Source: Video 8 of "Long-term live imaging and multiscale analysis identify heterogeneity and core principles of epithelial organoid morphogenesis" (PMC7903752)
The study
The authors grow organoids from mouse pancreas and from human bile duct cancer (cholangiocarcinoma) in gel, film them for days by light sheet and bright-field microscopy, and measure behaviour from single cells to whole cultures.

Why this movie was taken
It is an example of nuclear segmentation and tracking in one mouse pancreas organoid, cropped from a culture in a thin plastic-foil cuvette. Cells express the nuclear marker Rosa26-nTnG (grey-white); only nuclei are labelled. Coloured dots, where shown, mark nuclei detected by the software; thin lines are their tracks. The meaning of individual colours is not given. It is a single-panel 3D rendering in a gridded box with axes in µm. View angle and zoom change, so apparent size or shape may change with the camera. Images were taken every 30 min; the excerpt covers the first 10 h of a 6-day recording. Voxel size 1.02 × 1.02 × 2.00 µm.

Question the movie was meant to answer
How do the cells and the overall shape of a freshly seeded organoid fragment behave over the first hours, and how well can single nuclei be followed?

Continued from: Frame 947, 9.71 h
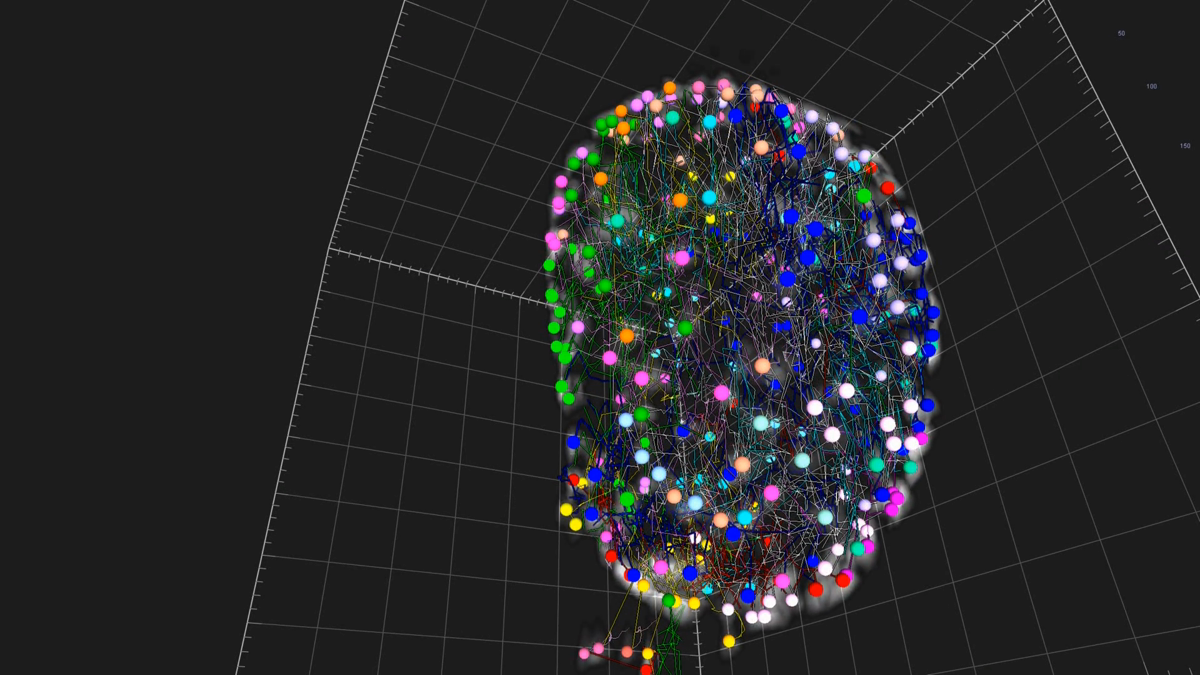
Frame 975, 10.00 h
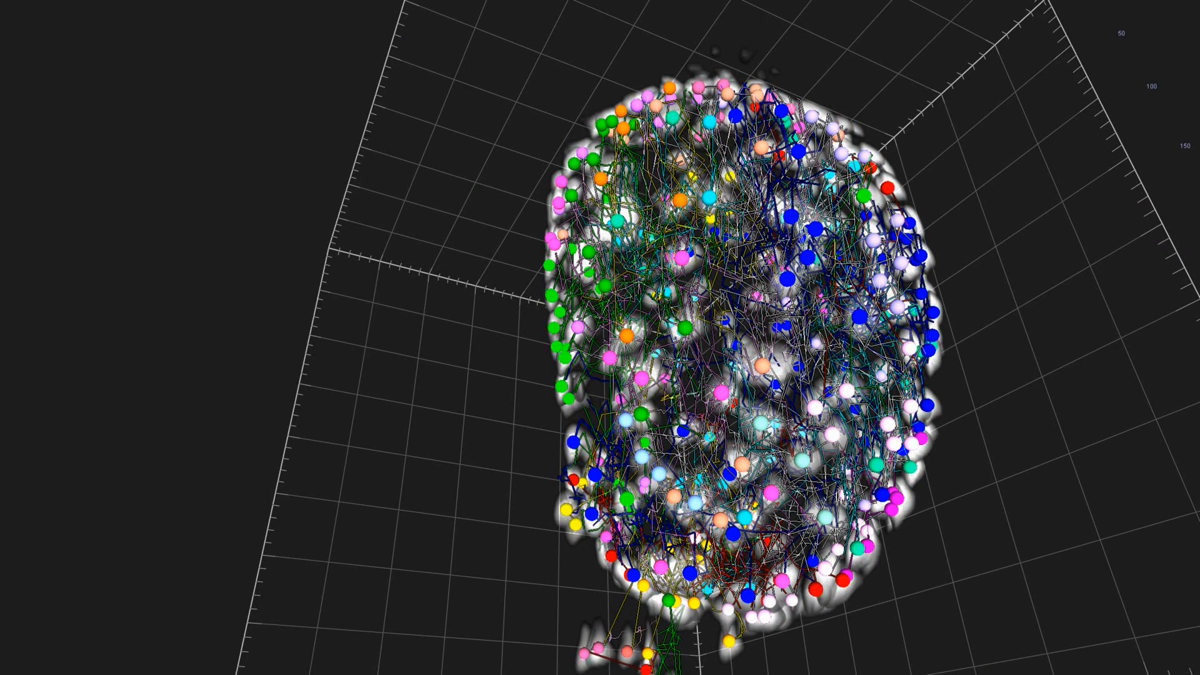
The organoid is still held at its inflated stage: every dot stays put while the nuclear display brightens, so no expansion, migration or division can be read here.

The fuller signal shows the wall better. Nuclei follow one another around the rim, mostly in a single row, while those facing us are broad and separated by dark gaps, as expected of a stretched one-layered epithelium around a probable lumen. The shallow dent above the lower lobe remains. Bright nuclei now also line both flanks, so I made too much of the bright base as a sign of crowding; it partly reflected stronger nuclei appearing first.

Most visible nuclei carry a dot, and the outlying dots below the base sit on real nuclei, probably cells left outside the resealed wall. Faint bodies above the top carry none and could be dim shed cells, debris or blur. Detection is therefore good in the spread wall, but the dense web of crossing tracks leaves individual lineages unproven.

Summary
Pancreas organoids are duct-like epithelial shells around fluid. A torn piece must bring its free edges together, reseal, then inflate as ion transport draws in water. The movie plays one early sequence three times, with rewinds and holds between, so labels give positions in the movie and not the organoid's age. Each forward run has about 39 image steps, close to 20 h at 30 min each and longer than the stated 10 h; a matching organoid in the study's clocked overview movie follows the longer scale.

The fragment starts as an open, curled strip with a cup-like flap, a crowded bend and a frayed tail (0.00 h; held with dots at 3.80-4.33 h). It contracts for roughly its first nine hours, from about 350 to 240 µm long: the cup sinks onto the bend and the lower parts merge, probably under actomyosin tension (begun at 4.35-4.62 h). The resulting bean then rounds over about ten hours into a shell whose nuclei line a continuous rim and spread apart (about 1.29 h, 5.38-7.43 h and 8.85-9.71 h). This fits a sealed, stretching wall, although no marker shows lumen or junctions. The shrinking at 2.55-3.80 h and 7.64-7.97 h is rewound time, not collapse: in the second rewind earlier dot patterns return and the tracks shorten. A few cells remain outside.

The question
The movie answers it partly. Overall shape is clear: over about 20 h the cells move collectively, compacting an open fragment (4.11 h) into a bean and expanding it into a rounded shell (5.38 h, 10.00 h). The same change seen from a second angle supports real expansion in depth. The shell's outlined face more than doubles from the bean (8.85-9.71 h) while detected nuclei rise by only about a fifth, so stretching explains most of it, but missed nuclei leave room for divisions.

Single nuclei are detected well in the spread wall (10.00 h), but less reliably in the dim tail (4.11 h). Following them is less secure: tracks zigzag in the crowded bend and some long links look wrong (4.35-4.62 h), while dots change number and colour between steps (9.40 h). Group movement is convincing; individual lineages and division counts are not. Sampling every 30 min limits both.

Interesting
1. Compaction leads swelling, but the two overlap: the body starts to widen some hours before it is shortest (between 0.02 and 1.29 h). Tension may close the edges before much fluid can accumulate. I am confident of the order but only moderately of the mechanism. Test with a myosin inhibitor, a CFTR inhibitor applied separately, and membrane labelling plus fluorescent dextran to time sealing.

2. Inflation is uneven. The base yields slowly and the notched flank opens late, then nearly levels (9.18-9.40 h). Matrix anchorage may hold the base, while the flank may be an unfolding crease. I am confident of the pattern, less so of the causes. Test by tracking beads in the gel, softening it locally, and imaging F-actin and laminin.

3. Some tail cells stay outside the shell, yet shift toward it (5.38-5.67 h, 7.43 h). They may be tethered or carried by deforming gel; some could later rejoin, die or found new organoids. I am sure they remain outside during this excerpt, but not why. Test with membrane and death markers, cutting suspected tethers, and following them through the six-day recording.

